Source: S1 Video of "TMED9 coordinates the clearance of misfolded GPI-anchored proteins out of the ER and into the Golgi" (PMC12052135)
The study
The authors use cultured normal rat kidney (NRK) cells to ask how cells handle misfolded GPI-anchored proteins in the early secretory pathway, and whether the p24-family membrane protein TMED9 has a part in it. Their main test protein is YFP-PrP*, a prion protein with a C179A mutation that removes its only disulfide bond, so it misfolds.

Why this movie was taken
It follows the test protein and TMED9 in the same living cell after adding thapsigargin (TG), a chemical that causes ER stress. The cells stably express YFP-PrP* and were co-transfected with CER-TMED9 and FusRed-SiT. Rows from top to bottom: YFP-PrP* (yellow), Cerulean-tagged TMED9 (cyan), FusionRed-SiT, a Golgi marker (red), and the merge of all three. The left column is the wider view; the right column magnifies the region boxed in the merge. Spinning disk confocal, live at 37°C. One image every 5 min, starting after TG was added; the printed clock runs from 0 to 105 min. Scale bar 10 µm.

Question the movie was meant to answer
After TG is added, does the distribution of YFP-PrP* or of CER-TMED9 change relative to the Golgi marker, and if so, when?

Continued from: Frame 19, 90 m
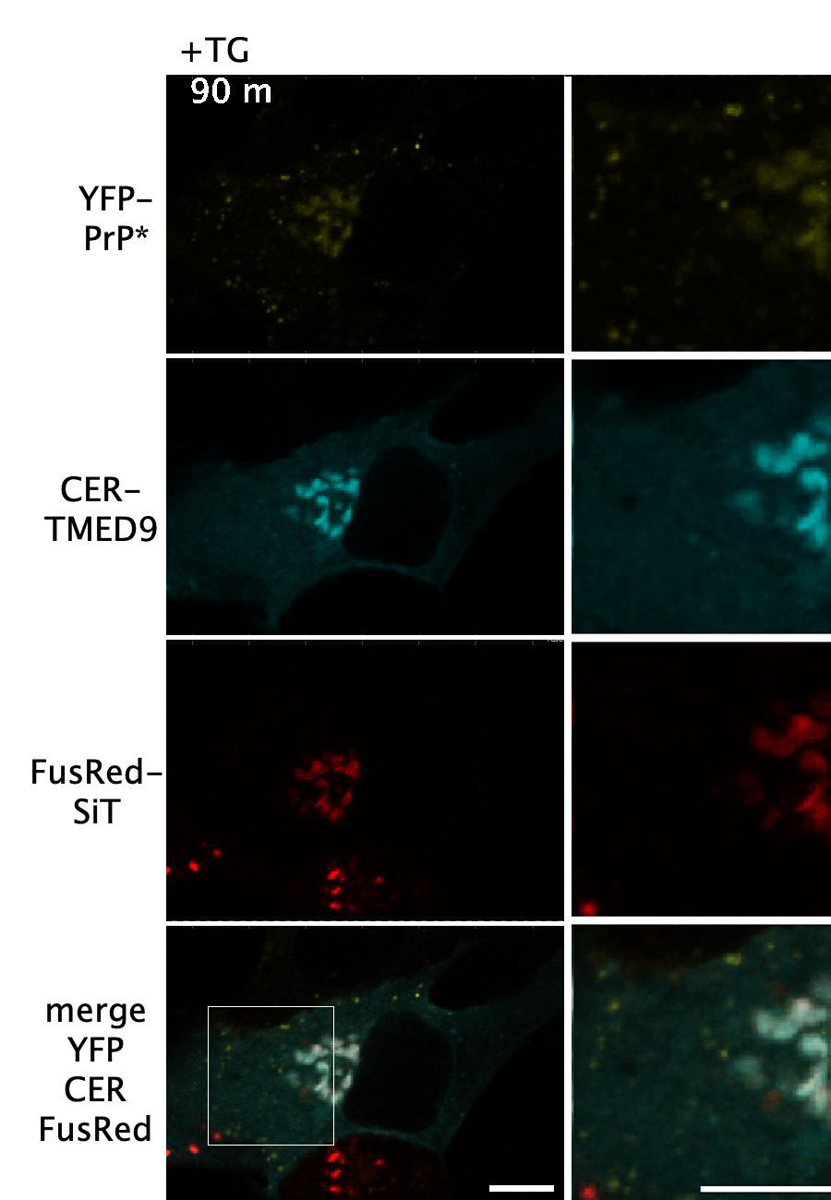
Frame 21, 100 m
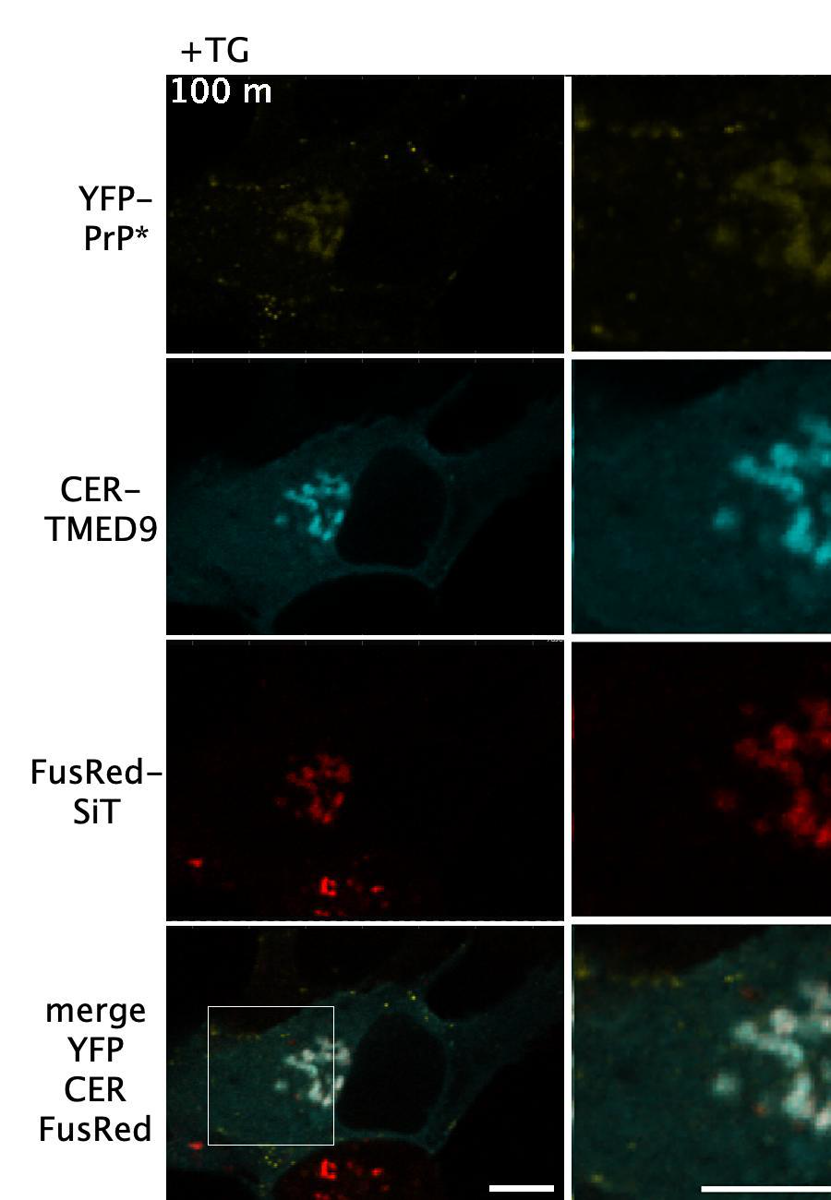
The cell keeps its late arrangement: a faint remnant of misfolded PrP* in the Golgi, TMED9 still concentrated there, and no PrP*-filled ER. Golgi YFP-PrP* fades only slightly between 90 and 100 min, so the main export phase is over and what remains leaves slowly or is bleaching.

The outlying PrP* compartments thin out in the cytoplasm beside the Golgi, and by 100 min many of those still visible line the cell margin, including a row along the edge in the magnified view. These could be endosomes or carriers just under the plasma membrane, or clusters at the surface. A small focus change could also hide the interior ones, and lysosomal loss remains possible. None carries obvious TMED9.

A Golgi element set slightly apart from the main cluster becomes compact and brighter in TMED9 from 95 min, with weaker SiT and faint PrP*. It is probably a Golgi fragment coming into focus or rounding up, rather than TMED9 leaving with cargo.

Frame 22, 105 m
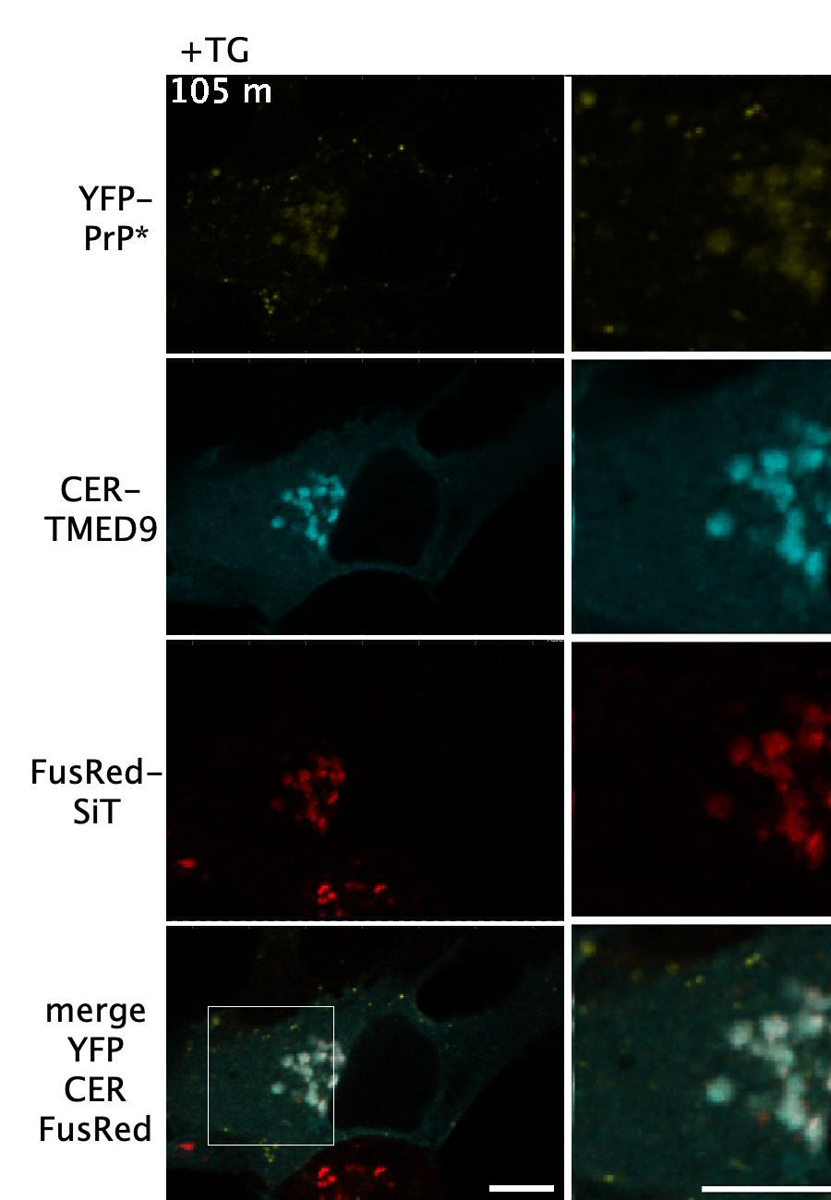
The cell ends the movie with its Golgi breaking into rounder units, while a faint remnant of misfolded PrP* stays inside them. Between 100 and 105 min the linked Golgi elements become more bead-like in both TMED9 and SiT, though several still touch. The outlying element is now a larger, rounder body carrying TMED9, SiT and weak PrP*, which strengthens its reading as a Golgi fragment rather than a TMED9 carrier. Swelling or partial fragmentation under disturbed calcium is possible, but this rounding has come and gone before and focus may contribute.

PrP* compartments remain concentrated toward the cell margin. The row seen at 100 min has loosened into separate spots, but a cluster at the opposite margin persists and about half of the visible puncta lie within 2 µm of an edge, more than their even spread would give. This bias has built up since about 60 to 80 min, so it is a lasting trend. Peripheral endosomes, or clusters at the surface, would explain it; there is no marker for either.

Over the whole movie, PrP* left the ER from about 15 min, filled the Golgi by 25 to 30 min, then drained to about a quarter of its peak there. TMED9 stayed mainly in the Golgi, so PrP* moved through TMED9's compartment. Whether the two bind there cannot be read from this movie, nor can it show whether export needs TMED9.

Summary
NRK cells hold misfolded YFP-PrP* in the ER until stress releases it into the secretory pathway. At 0 min PrP* fills an ER-like haze and nuclear rim, while CER-TMED9 sits mainly in the SiT-marked Golgi with a weaker ER-like pool. By 15 min PrP* gathers into puncta, probably exit sites or transport intermediates, and begins to enter the Golgi. By 25 min the Golgi is its brightest compartment, and by 30 min the ER is nearly cleared. Thapsigargin probably weakens calcium-dependent chaperone retention. The speed favours existing machinery over newly made UPR proteins; in other work release survives 16 h of blocked protein synthesis (PMC10499038).

The Golgi stays full from 25 to 35 min, then dims for PrP* as peripheral puncta stand out, suggesting onward export toward the surface or endosomes. About half the peak is left at 60 min and a quarter at 105 min, when the puncta lie increasingly near the cell margin. TMED9 stays concentrated in the Golgi at nearly constant brightness, as expected for recycled or retained machinery rather than cargo. Bleaching may contribute to the late YFP fading, and the final destination of PrP* is unmarked.

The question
YFP-PrP* clearly redistributes relative to the Golgi; CER-TMED9 does not visibly do so. PrP* is absent from the SiT cluster as a distinct signal at 0 min, rises there barely at 10 and clearly by 15 min, peaks at 25 to 35 min, and is much weaker there at 60, 90 and 105 min. TMED9 overlaps SiT throughout, although the Golgi they share changes shape.

The movie answers the localisation question clearly for this cell. It does not exclude minor TMED9 movement: averaged over many early PrP* puncta, TMED9 is weakly enriched, and rapid cycling would be missed at 5-min intervals. There is no untreated control here, though in the S3 cell PrP* stayed in the ER until thapsigargin was added and then reached the perinuclear region within 10 min. Co-localisation does not show binding or a requirement for TMED9; the S2 movie addresses the requirement, because the cell described as fully depleted of TMED9 keeps its PrP* in the ER while a less depleted cell exports it.

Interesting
1. Golgi elements round up by 25 min, become more connected by 70 to 85 min, and are bead-like again at 105 min. Calcium disturbance or cargo load could swell or fragment them; thapsigargin fragments the Golgi in another cell type (PMC5450315). I am moderately sure of the shape change and unsure of its cause. Volume imaging or EM, with thapsigargin in cells lacking PrP*, would separate these.

2. PrP* puncta carry a faint average TMED9 excess, about 8 to 9% over surroundings, from 15 to 30 min, but it is nearly gone at 45 to 50 min when the puncta are brighter. PrP* may travel with a little TMED9 into the Golgi and largely part from it there. I am fairly confident that no strong TMED9 signal leaves, less so about the sorting, because PrP* is reported to reach the surface with cargo receptors (PMC6541436). Surface-antibody uptake with endosome markers and faster imaging would test this.

3. A neighbouring cell without detectable CER-TMED9 shows puncta by 10 min, before the main cell, and has lost most of its PrP* haze by 25 min. Export therefore does not depend on the tagged protein, and endogenous TMED9 presumably acts there, in line with the S2 knockdown. I am fairly confident, from one partly visible cell. Whether tagging or overexpression delays release would need many cells.

